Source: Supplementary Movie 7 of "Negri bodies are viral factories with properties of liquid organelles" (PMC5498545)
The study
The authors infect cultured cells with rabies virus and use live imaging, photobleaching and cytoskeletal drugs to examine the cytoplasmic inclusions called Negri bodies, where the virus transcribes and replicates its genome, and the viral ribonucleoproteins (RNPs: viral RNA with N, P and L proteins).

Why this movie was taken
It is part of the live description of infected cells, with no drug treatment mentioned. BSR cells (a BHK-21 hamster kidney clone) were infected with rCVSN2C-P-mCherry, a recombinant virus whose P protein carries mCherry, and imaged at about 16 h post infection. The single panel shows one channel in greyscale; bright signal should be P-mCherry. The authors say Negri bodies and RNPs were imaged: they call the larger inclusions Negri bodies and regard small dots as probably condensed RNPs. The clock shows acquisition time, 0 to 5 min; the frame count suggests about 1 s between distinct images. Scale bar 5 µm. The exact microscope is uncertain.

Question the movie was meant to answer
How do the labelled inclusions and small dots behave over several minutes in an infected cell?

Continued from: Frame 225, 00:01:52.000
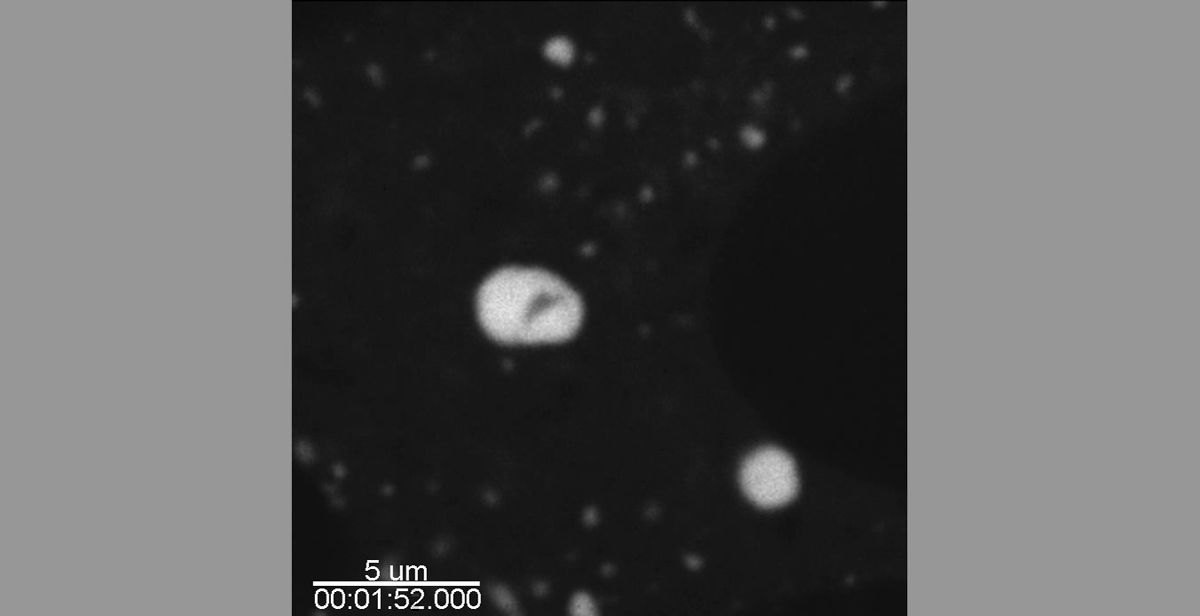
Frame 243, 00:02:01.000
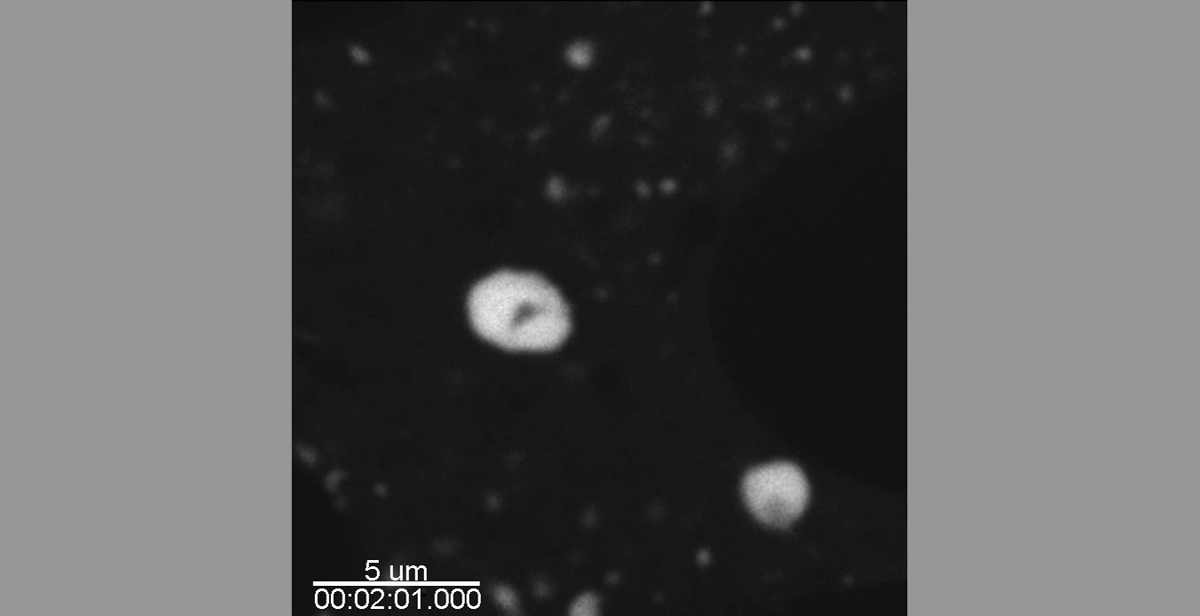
The nuclear-side Negri body repeats an earlier sequence, supporting soft material that flows around an intruding structure. It is round at 112 s, angular by 114 s, and notched on the side away from the nucleus from 115 to 118 s. A P-poor spot, darker than the surrounding cytoplasm, lies just outside that side from 112 to 115 s, so an unlabelled organelle probably presses in there. By 120 s the outline is round again, with a dim patch where the notch was.

A small dot may also join this body. It moves about 1 µm toward the body between 115 and 116 s, touches it at 117 s and is gone at 118 s. Fusion of a small droplet or RNP would explain this, but passing above or below it would look the same. At 121 s a very faint trace leaves the opposite side for less than 1 µm, too weak to interpret.

The large body holds its P-poor pocket open throughout, so something probably occupies it. A bump appears on its edge at 115 s, close to where a dot lay until 112 s, and is gone by 118 s; the dot may have merged, but it is too faint at 114 s to follow. The small inclusion by the nuclear margin fades, by moving out of focus or dispersing.

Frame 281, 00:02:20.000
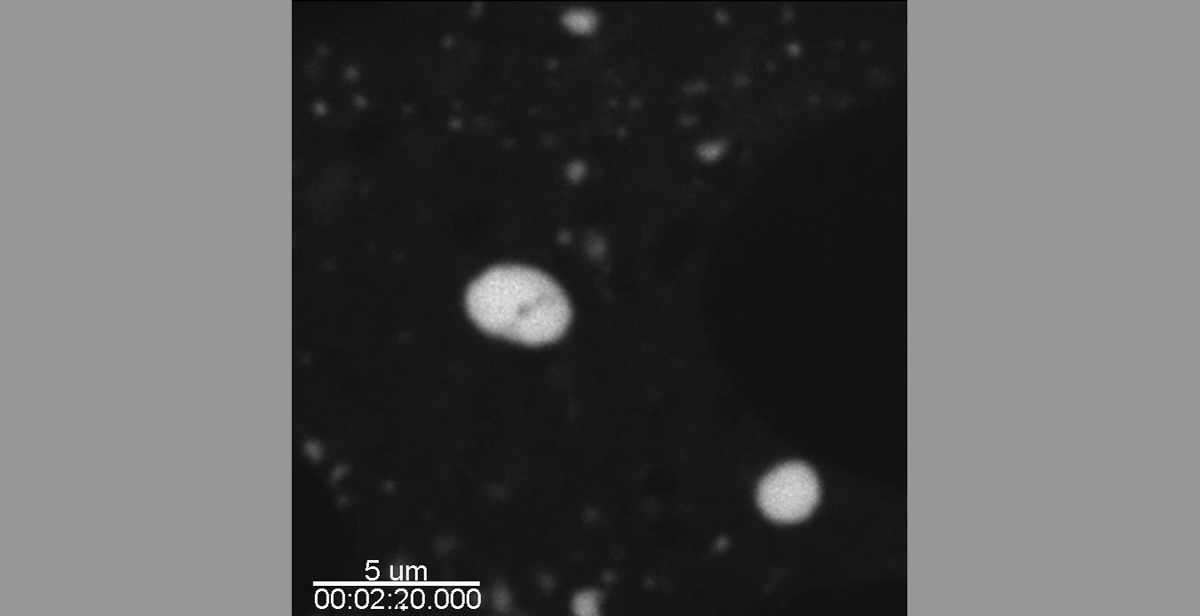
The nuclear-side Negri body appears to eject a P-containing rod, the clearest release seen so far. At 127 s a thread is attached to the body's side away from the nucleus and reaches about 1.5 µm. At 128 s its brighter outer part is a rod 1.3 µm long, joined back to the body only by a faint trace and ending 2.3 µm away, and at 129 s the rod lies 2.9 to 3.7 µm away and is leaving the field. The tip moves roughly 1 µm per second in a nearly constant direction, which fits an RNP pulled out and carried along a track, as microtubule transport of ejected rabies RNPs does elsewhere (PMC9767369). A faint dot lay about 0.8 µm off this side at 126 s, so an outside particle that briefly touched the body is not fully excluded. The body is boxy at 128 to 130 s and rounds up within about 10 s.

The large body nearly closes its P-poor pocket without losing the crease beneath it. The pocket lengthens by 124 s and narrows to a fine seam by 128 s; a notch on the side away from the nucleus opens by 126 to 128 s, recurs at 134 and 138 s, and is smooth at 140 s. A membrane tubule whose swollen part slides through would explain this, as would a surface fold pumping cytosol in and out.

The small inclusion by the nuclear margin brightens again by 128 s, favouring focus loss over dispersal.

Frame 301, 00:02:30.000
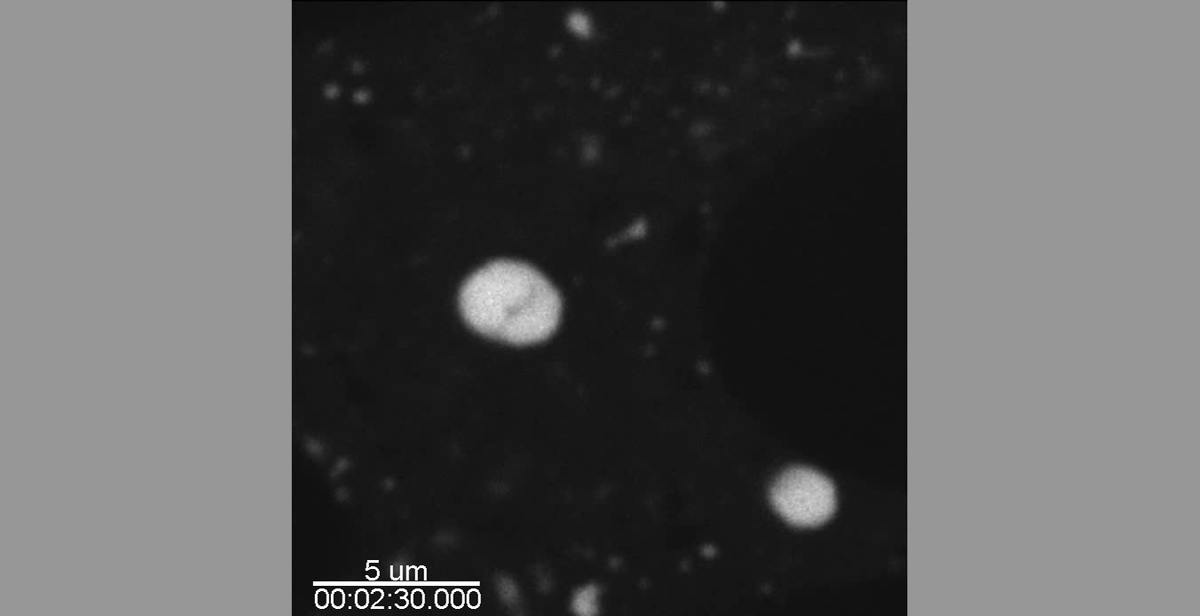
A small inclusion near the large Negri body is drawn out into a strand, probably by a local pull on soft viral material. It comes into clearer focus at 142 s and looks lumpy at 144 s. It then narrows, and by 150 s is about 1.4 µm long, with a thicker end toward the nucleus and a thin tail behind. Its midpoint moves about 1.2 µm toward the nucleus between 142 and 150 s, fitting slow drag along a track.

A bright dot appears in contact with the large body at 142 s, lies about 0.5 µm off it at 143 s, and dims by 144 s. Release of an RNP would produce this sequence. A faint dot was already about 0.5 µm from the edge at 141 s, however, so a particle that came into focus, touched the body and moved off is equally possible.

The large body keeps its seam and briefly dents again at 148 s, so the obstacle or fold persists.

The nuclear-side body becomes pointed at 142 to 143 s, shifts about 0.6 µm by 144 s while the large body barely moves, then loses its corners, again as if pushed or pulled and then relaxing. Faint dots appear along the nuclear margin from 145 s; their origins are unseen.

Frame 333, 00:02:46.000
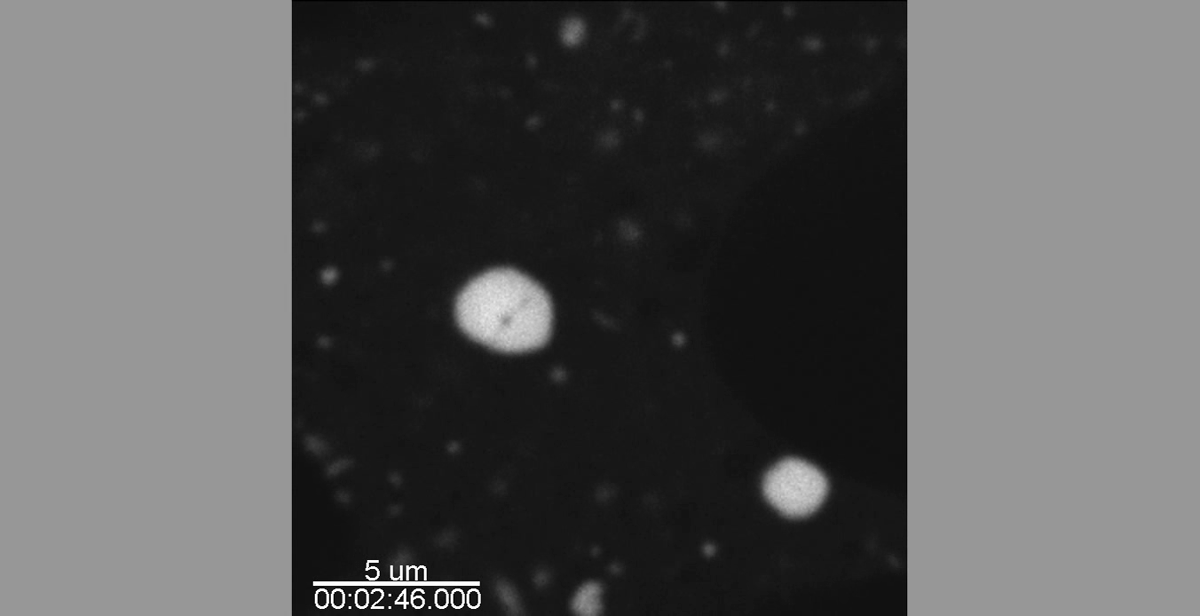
The strand of viral material near the large Negri body is stretched and then shortens, so it behaves as soft, recoverable material under a brief pull. It compacts to about 1 µm at 152 s, thins to over 2 µm by 156 s, curves at 158 s, shortens to a rod at 160 s and is a tailed blob at 164 s. The faint round dot in its place at 166 s is probably the same inclusion rounding up as surface tension takes over, partly out of focus. It ends almost where it was at 150 s, which favours intermittent tugging at its ends over the sustained drag suggested earlier.

The large body keeps its seam, and the P-poor gap contracts to a small spot on it by 164 s, so an obstacle or fold still seems to hold the crease open. The nuclear-side body stays rounded apart from slight, passing corners.

A dot near the large body brightens gradually from 156 s, and another lingers within about 0.5 µm near the nucleus; the first is never seen leaving the body, so entry into focus is the simpler reading.

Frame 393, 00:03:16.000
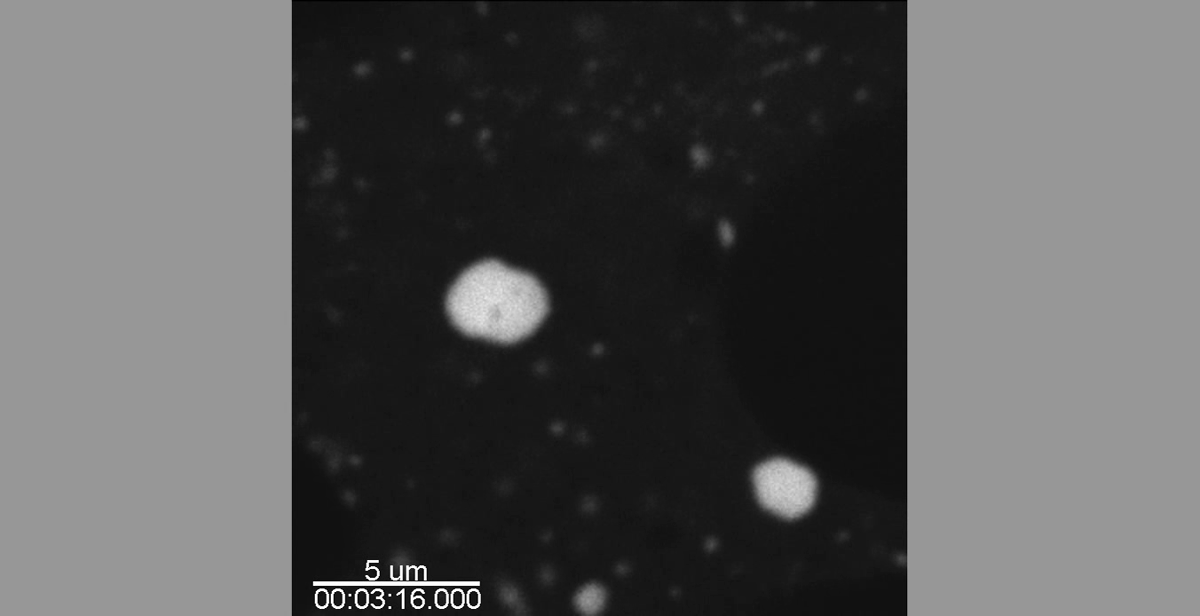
Small inclusions beside the nucleus may fuse here, as liquid droplets would. A tailed inclusion at 176 s is a touching pair at 181 s, one elongated body at 186 s and a compact one at 191 s. Merging followed by rounding fits, but a single strand beading and recoiling would look similar. It then moves about 0.8 µm along the nuclear margin between 186 and 191 s and is elongated again by 196 s, probably under a fresh pull.

The large Negri body keeps its seam and stays smooth until 191 s, then becomes slightly two-lobed by 196 s, indented near one end of the seam as its P-poor spot enlarges near the opposite margin. A persistent obstacle or fold creasing soft material would explain both, without division. The nuclear-side body dents at 171 to 176 s, rounds, then turns angular.

A notched small inclusion far from the nucleus rounds up. The dot near the large body jiggles within about 1 µm without joining it, suggesting confinement rather than directed transport.

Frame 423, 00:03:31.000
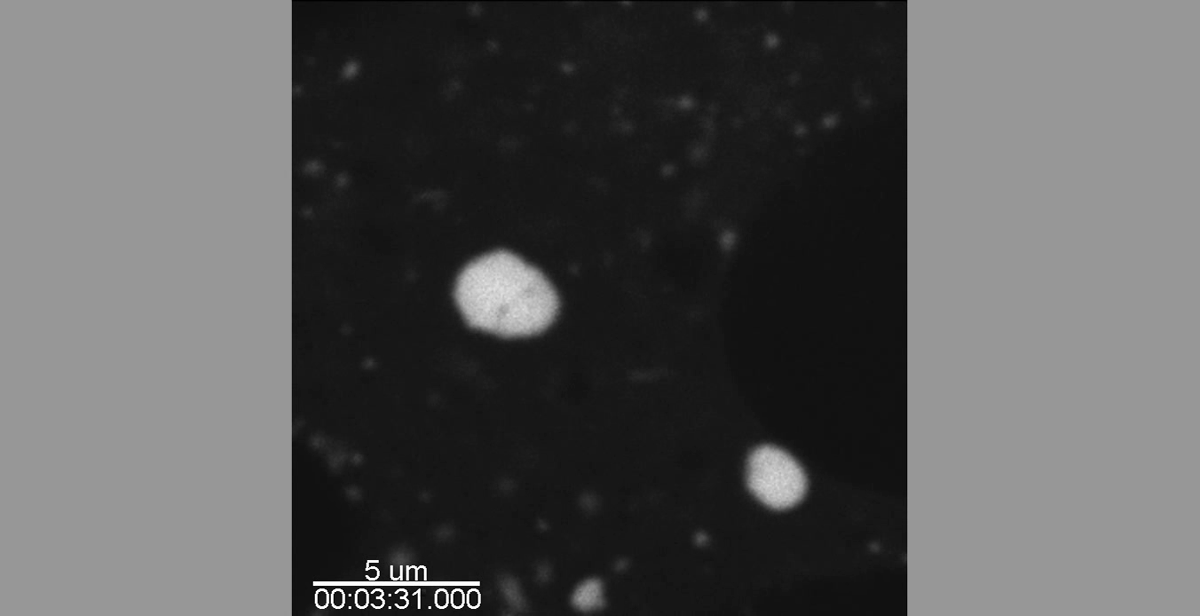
The large Negri body fills its surface indentation but keeps the underlying P-poor crease, so its material still flows while something, or a stable fold, holds the crease open. The two-lobed outline softens by 201 s and is a smooth oval at 204 s. By 211 s the seam is again plain from the P-poor spot toward the nucleus-facing edge, where a slight shoulder returns. Because the dent keeps recurring near the seam's end, a lasting structure or fold fits better than unrelated collisions.

The nuclear-side body is slightly bean-shaped at 204 s and angular at 206 s, then settles into an oval of about 2.1 by 1.8 µm, shifted roughly 0.4 µm.

The elongated inclusion at the nuclear margin rounds by 201 s, then gains a tail and dims from 208 s, as if pulled again while partly leaving focus. The inclusion far from the nucleus goes from round to notched. A dot elongates at 206 s and is gone by 208 s; a faint 1.2 µm streak at 211 s suggests a moving RNP or stretched strand, but the two cannot be linked.

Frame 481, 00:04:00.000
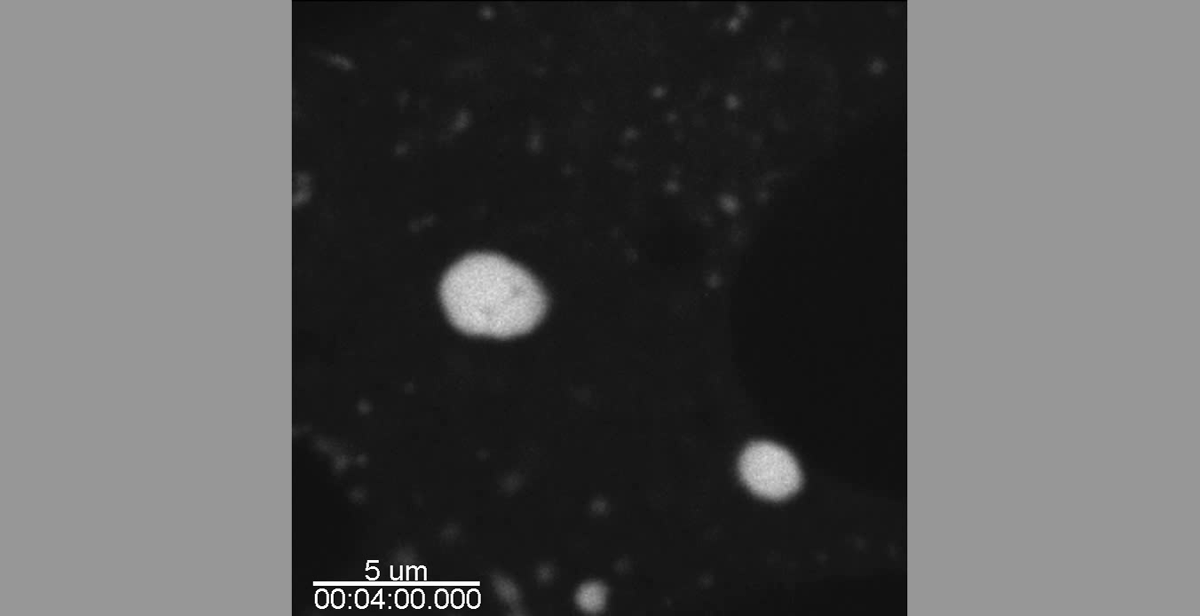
The large Negri body keeps its crease but pinches it into two separate P-poor gaps, so the viral material closes along most of the crease while something, or a stable fold, still holds two points open. The seam is thin at 216 s, faint at 220 s and plain again at 226 s. By 235 s two distinct spots mark roughly its ends. A tubule with swellings, or a fold tilting through the focal plane, could explain this. The body's edge rises to a blunt peak at 226 to 230 s, then smooths as the body drifts about 0.4 µm. At 235 s a faint beaded strand runs from near this edge to a dot about 1 µm away, but its link to the body is too weak to call an ejection.

The inclusion at the nuclear margin behaves like a fluid droplet pulled around an obstacle. It dims after 220 s, moves along the margin as an elongated particle, and at 232 s stretches into a thin strand curving beside a round P-free structure about 1 µm across, probably an organelle. It is compact again at 233 s, widens at 234 s and rounds by 235 s.

The nuclear-side body's long axis changes direction between 230 and 235 s before it becomes rounder by 240 s. Another dot stays within about 1 µm of the large body from 228 s, brightest at 235 s, without visibly docking.

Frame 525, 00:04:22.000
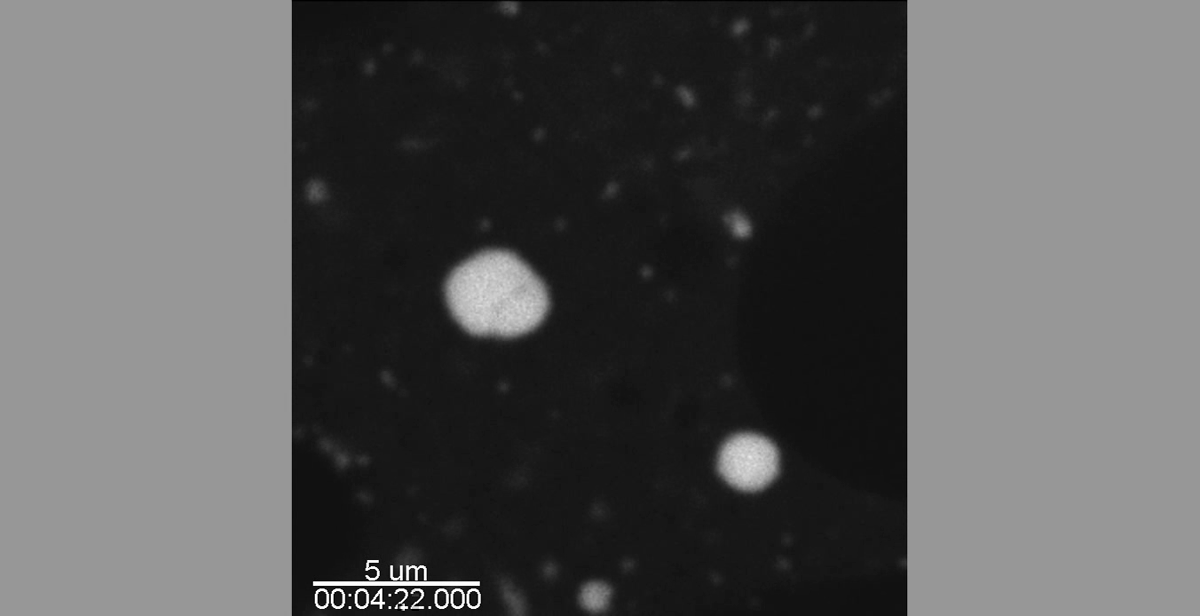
A small viral particle now shows fast, directed transport. A dim, elongated patch below the large Negri body at 246 to 248 s gives way to a bright dot at 249 s, a short rod at 250 s and a streak about 2 µm long at 251 s, travelling away from the nucleus and slowing to a hooked bead by 253 s. If this is one particle, it covers more than 2 µm in one second, a speed and straightness that fit a microtubule motor rather than diffusion. It stays at least 0.8 µm from the body, so it is not seen to leave it.

The large body's two P-poor gaps rejoin as a single crease, clear from 251 s and nearly spanning the body by 258 s. They therefore probably marked one tubule or fold, pinched shut or tilted out of focus between them.

The nuclear-side body is drawn to a point away from the nucleus at 254 to 255 s, with a faint P-containing tip about half a micrometre long that is gone by 256 s. It then becomes an almost perfect 1.75 µm disc by 262 s, as surface tension would produce, and moves about 0.6 µm after 258 s while the nuclear margin stays still, implying a local force.

Two dots at the nuclear margin at 244 s give way to one brighter inclusion by 246 to 248 s, from merging or entry into focus. At 260 s a faint thread runs from it along the margin.

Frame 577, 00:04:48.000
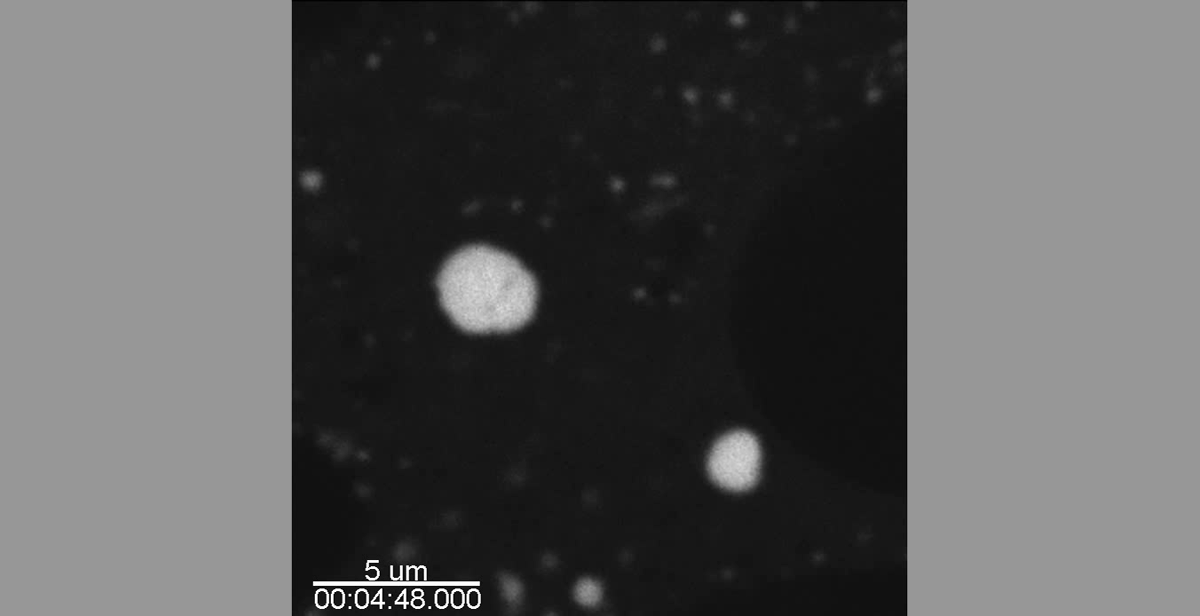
The large Negri body keeps the same crease, so a lasting intruder or stable fold still fits better than passing collisions. The seam is clear at 266 s, fades by 270 s and returns. At 275 s the body is more upright, with a notch where the crease meets its edge away from the nucleus. The notch shallows as the body broadens again, and by 288 s only a short seam and a small P-poor spot remain.

The nuclear-side body is pointed at 266 s and boxy at 270 s, rounds at 275 to 280 s, then is flattened on the side facing the nucleus by 288 s. Relaxation is again followed by a fresh load. Between 275 and 288 s it shifts about 0.6 µm, while the nuclear margin moves less than 0.1 µm and the large body less than 0.2 µm, so the force on it is local rather than whole-cell movement.

The elongated inclusion at the nuclear margin is only a faint smear by 266 s, and at 270 s two dim blobs there are joined by a faint line. At 276 s a streak over 1 µm long lies along the same margin and is gone by 278 s. Stretching of the remnant along the margin would explain both, as would a passing RNP or strand entering focus briefly. Dots linger near the large body without visibly joining it.

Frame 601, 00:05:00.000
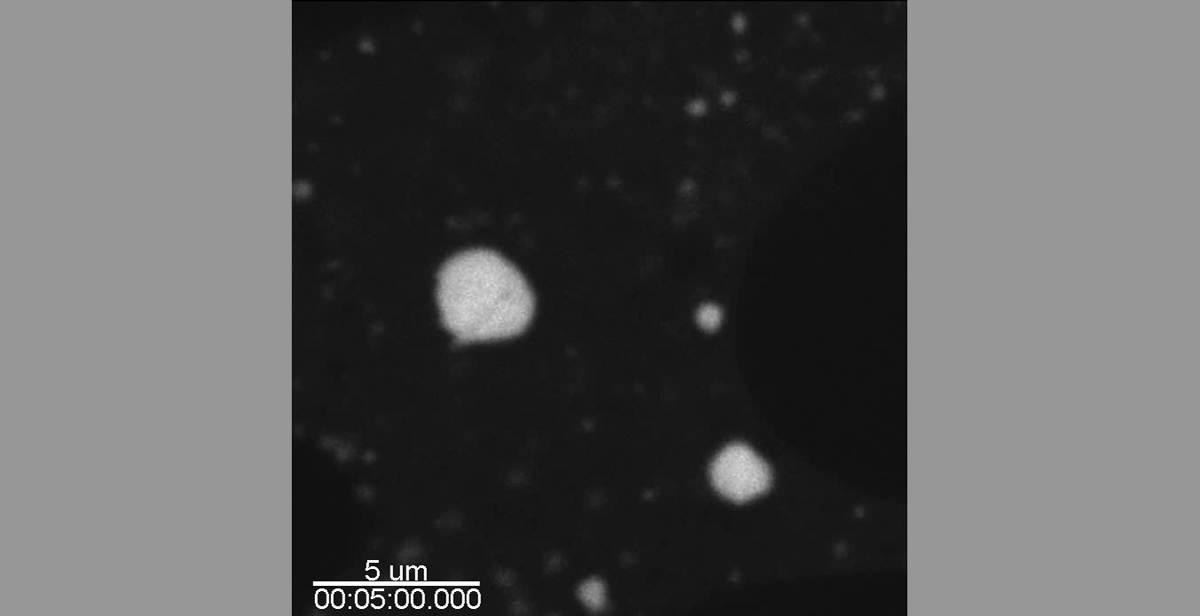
The large Negri body ends the movie still creased and under local force. The crease stays visible, a shallow notch opens by 292 to 294 s where it meets the edge away from the nucleus, and that side then flattens. At 300 s a roughly 0.4 µm P-containing point juts from the corner roughly in line with the crease. Like the stub at 89 s, it could be the first step of a release, or only a pull on the surface; the movie stops before this can be decided.

The nuclear-side body rounds by 292 s, then becomes pointed, nearly triangular and finally diamond-shaped as it shifts about 0.4 µm.

At the nuclear margin, a smear at 294 s becomes a bright, compact inclusion by 296 s and about 0.8 µm across by 300 s, probably by moving into focus and rounding up, since new assembly in 2 s is unlikely.

Over five minutes both large bodies deform and recover like soft, probably liquid material. The movie also contains two sequences that look like release of a P-containing rod, from the large body at 89 to 91 s and from the nuclear-side body at 127 to 129 s, which supports ejection of RNPs. Uptake is less clear: one dot touches the nuclear-side body at 117 s and disappears.

